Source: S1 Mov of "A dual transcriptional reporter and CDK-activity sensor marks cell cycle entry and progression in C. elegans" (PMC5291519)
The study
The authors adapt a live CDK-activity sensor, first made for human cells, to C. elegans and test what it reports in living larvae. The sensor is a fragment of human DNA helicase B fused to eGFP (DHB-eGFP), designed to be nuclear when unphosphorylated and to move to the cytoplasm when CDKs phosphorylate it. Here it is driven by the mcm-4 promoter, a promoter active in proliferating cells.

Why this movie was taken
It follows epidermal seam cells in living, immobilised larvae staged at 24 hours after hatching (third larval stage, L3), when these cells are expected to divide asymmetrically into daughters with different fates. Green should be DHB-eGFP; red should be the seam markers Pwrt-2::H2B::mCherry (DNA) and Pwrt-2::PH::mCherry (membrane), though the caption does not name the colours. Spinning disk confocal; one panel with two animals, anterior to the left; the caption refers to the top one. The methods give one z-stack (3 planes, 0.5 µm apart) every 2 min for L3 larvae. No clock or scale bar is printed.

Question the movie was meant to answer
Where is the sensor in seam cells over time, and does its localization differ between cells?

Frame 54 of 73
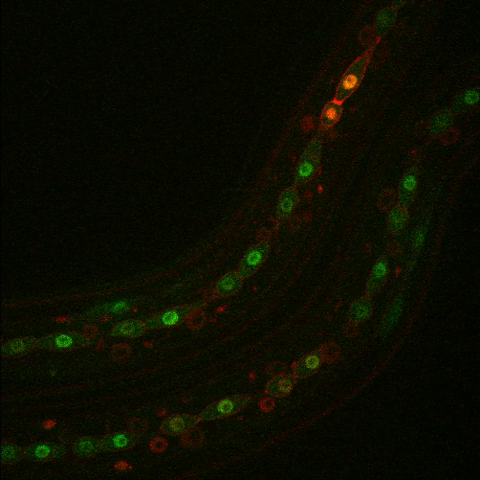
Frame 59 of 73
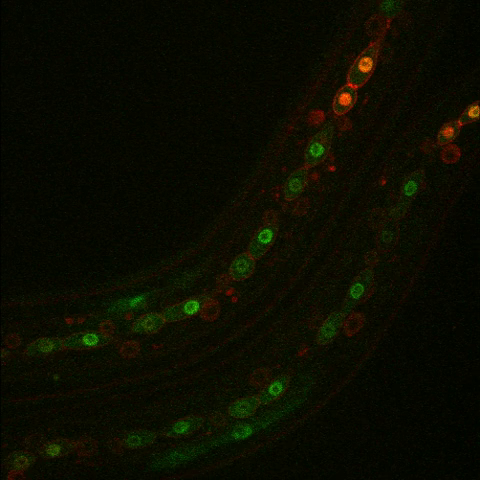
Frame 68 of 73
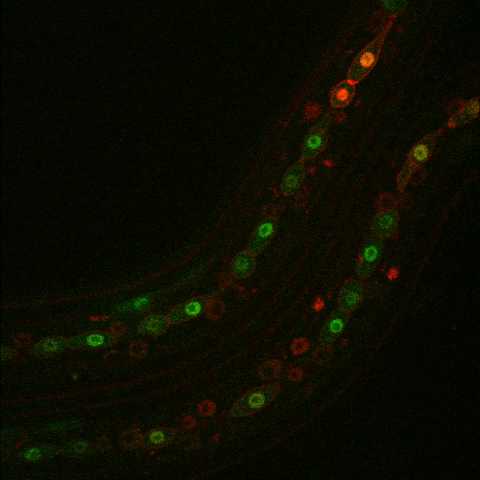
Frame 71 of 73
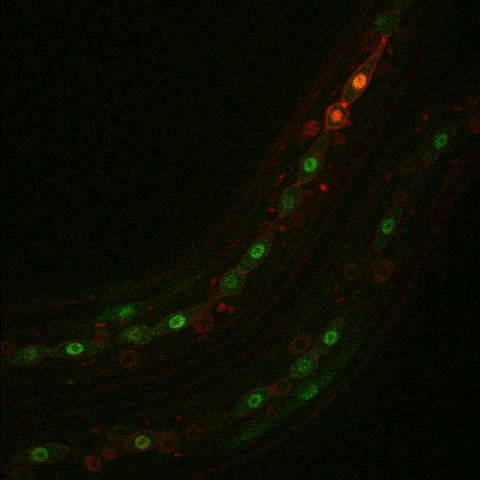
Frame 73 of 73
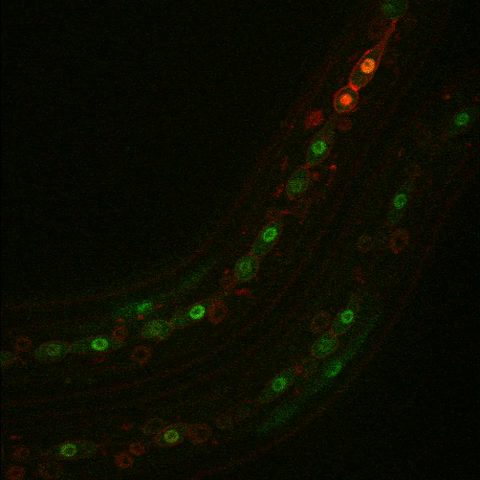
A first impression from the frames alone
An anterior nucleus keeps its H2B but loses most of its sensor in one interval, together with its PH outline. The notes measured about 90% of H2B retained while sensor fell to about a third, with the posterior sister and a neighbouring hypodermal nucleus nearly unchanged. Chromatin-bound histone would stay with the nucleus while soluble sensor dilutes into a syncytium, so this is the best single-cell evidence for fusion in the movie. It also suggests that low sensor in H2B-positive hypodermal nuclei could partly reflect dilution rather than only an inactive mcm-4 promoter.

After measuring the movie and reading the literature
Skin cell drains its reporter on joining neighbour
When a young worm skin cell loses its own outline, its nucleus keeps its DNA marker but loses about 70% of a free-floating reporter protein between two frames two minutes apart, as expected if it has just merged with the giant shared skin cell next door.

What cannot be tested comes first: these movies have no junction marker, no separate planes and no fusion mutant, and the neighbouring hypodermal nucleus shows no gain of sensor. Fusion is therefore inferred, though strongly.

In the third-stage larva each seam cell leaves a posterior seam daughter and an anterior daughter that later joins hyp7, the large shared skin cell. The first reader thought one anterior daughter was caught doing so between frames 65 and 66. The pixels agree. Its nucleus keeps its H2B (37.5 to 37.9) while sensor falls from 37.2 to 10.9, and sensor over the whole cell falls to 29%, so this is loss and not export to the cytoplasm. The membrane ring is present through frame 65 and absent afterwards. In 85 steps between measured frames of non-fusing cells, sensor never fell below 0.79 of its previous value; here it is 0.29. The worm slides, but the nucleus is found again in frames 70-73 between the same neighbours, with sensor at the level of the adjacent hypodermal nucleus.

The event repeats. Of six anterior daughters tracked in the two lower animals, five lose sensor to 8-25% and one keeps both outline and sensor; none of five posterior sisters does this. Three of the five are bracketed by consecutive frames. In four the outline visibly goes. The fifth, pair B, is weaker: at frame 66 it had lost 38% of sensor with its rim signal unchanged, it was unseen until frame 72, and its H2B was then 58%. So I do not claim that sensor and outline always vanish together. H2B readings also vary with depth, by about a third before the event in the main cell, and rim intensity is too noisy to stand alone in the main movie.

Fusion with hyp7 best explains loss of soluble protein and outline with chromatin-bound histone spared. Timing fits: at least 130 min after division, against 2-2.5 h reported by the same laboratory.

The source paper states and draws this fusion, but its passages and figures do not show sensor loss, and its ratio plots would hide it. Soluble reporter moving from bright to dark cells is an established fusion readout in embryos, and larval fusion here is known to need EFF-1. The finding is real and correctly read, but is a new example of a known process. Dilution matters just after fusion; for the lasting dimness of hypodermal nuclei the promoter is still the better explanation, since the eft-3 sensor is seen in all somatic cells.

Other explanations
Rapid sensor destruction without fusion (0.03): no mutant or partner gain excludes it; it would not by itself remove the PH outline (4 of 5 cells by eye).
Focus change or slide (0.02): H2B kept, sister keeps 90%, low state lasts through frame 73; none of 85 control steps is as large. Remains possible for B at frame 66 alone.
Wrong nucleus identified (0.01 for the group; higher for B, unseen from 67 to 71): A keeps its order with two neighbours; D1-D3 stay beside their sisters.
CDK-driven nuclear export (under 0.01): whole-cell signal falls to 29% in A.
Bleaching (under 0.01): sisters and upper animal unchanged.
Death or extrusion (under 0.01): nuclei persist with H2B, in S2 to about frame 80.

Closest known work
Nearest: PMC4723337 (Shinn-Thomas 2016), opened in passages. Embryonic hypodermal fusion is scored by soluble YFP or GFP moving from bright to dark cells, including falling GFP in the bright cell; absent or delayed in eff-1. Same readout principle. Left as new: larval seam daughters, and a retained H2B reference in the same nucleus, n=5 cells.
PMC6899014 (van der Horst 2019), opened in passages: same lab, same cells, 2-min movies, fusion 2-2.5 h after asymmetric division, CDK sensor used; sensor loss at fusion not found in those passages.
PMC8105389 (2021), opened in passages: EFF-1 needed for anterior seam daughters to join hyp7.
PMC5291519, source, opened: states the fusion.
PMC7880687, opened in passages: later CDK sensor; hyp7 fusion not found.
PMC5612239, opened in passages: EFF-1 puncta in larval V.a cells.
PMC5512614, searched inside for hyp7 and fusion: no match.

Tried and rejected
Frames 68-69 first looked like pair A but nuclear order differs and they show another region; excluded. S2 frames with red-green offset (60, 62) not used. Rim intensity as a stand-alone test in the main movie: rejected, because intact A at frames 59-60 and a ringless nucleus overlap the fused values. Sensor gain in hyp7: the one neighbour measured shows none (5.1 to 3.7). Claim that sensor and outline always vanish together: dropped because of B at frame 66. Dilution as the reason for lasting low sensor: not supported (Fig 1C, D). The S2 upper animal (symmetric divisions) was viewed but not measured. Several green-only anterior cells elsewhere in the lower animal seem to fade but were not counted, as they lack a strong H2B reference.

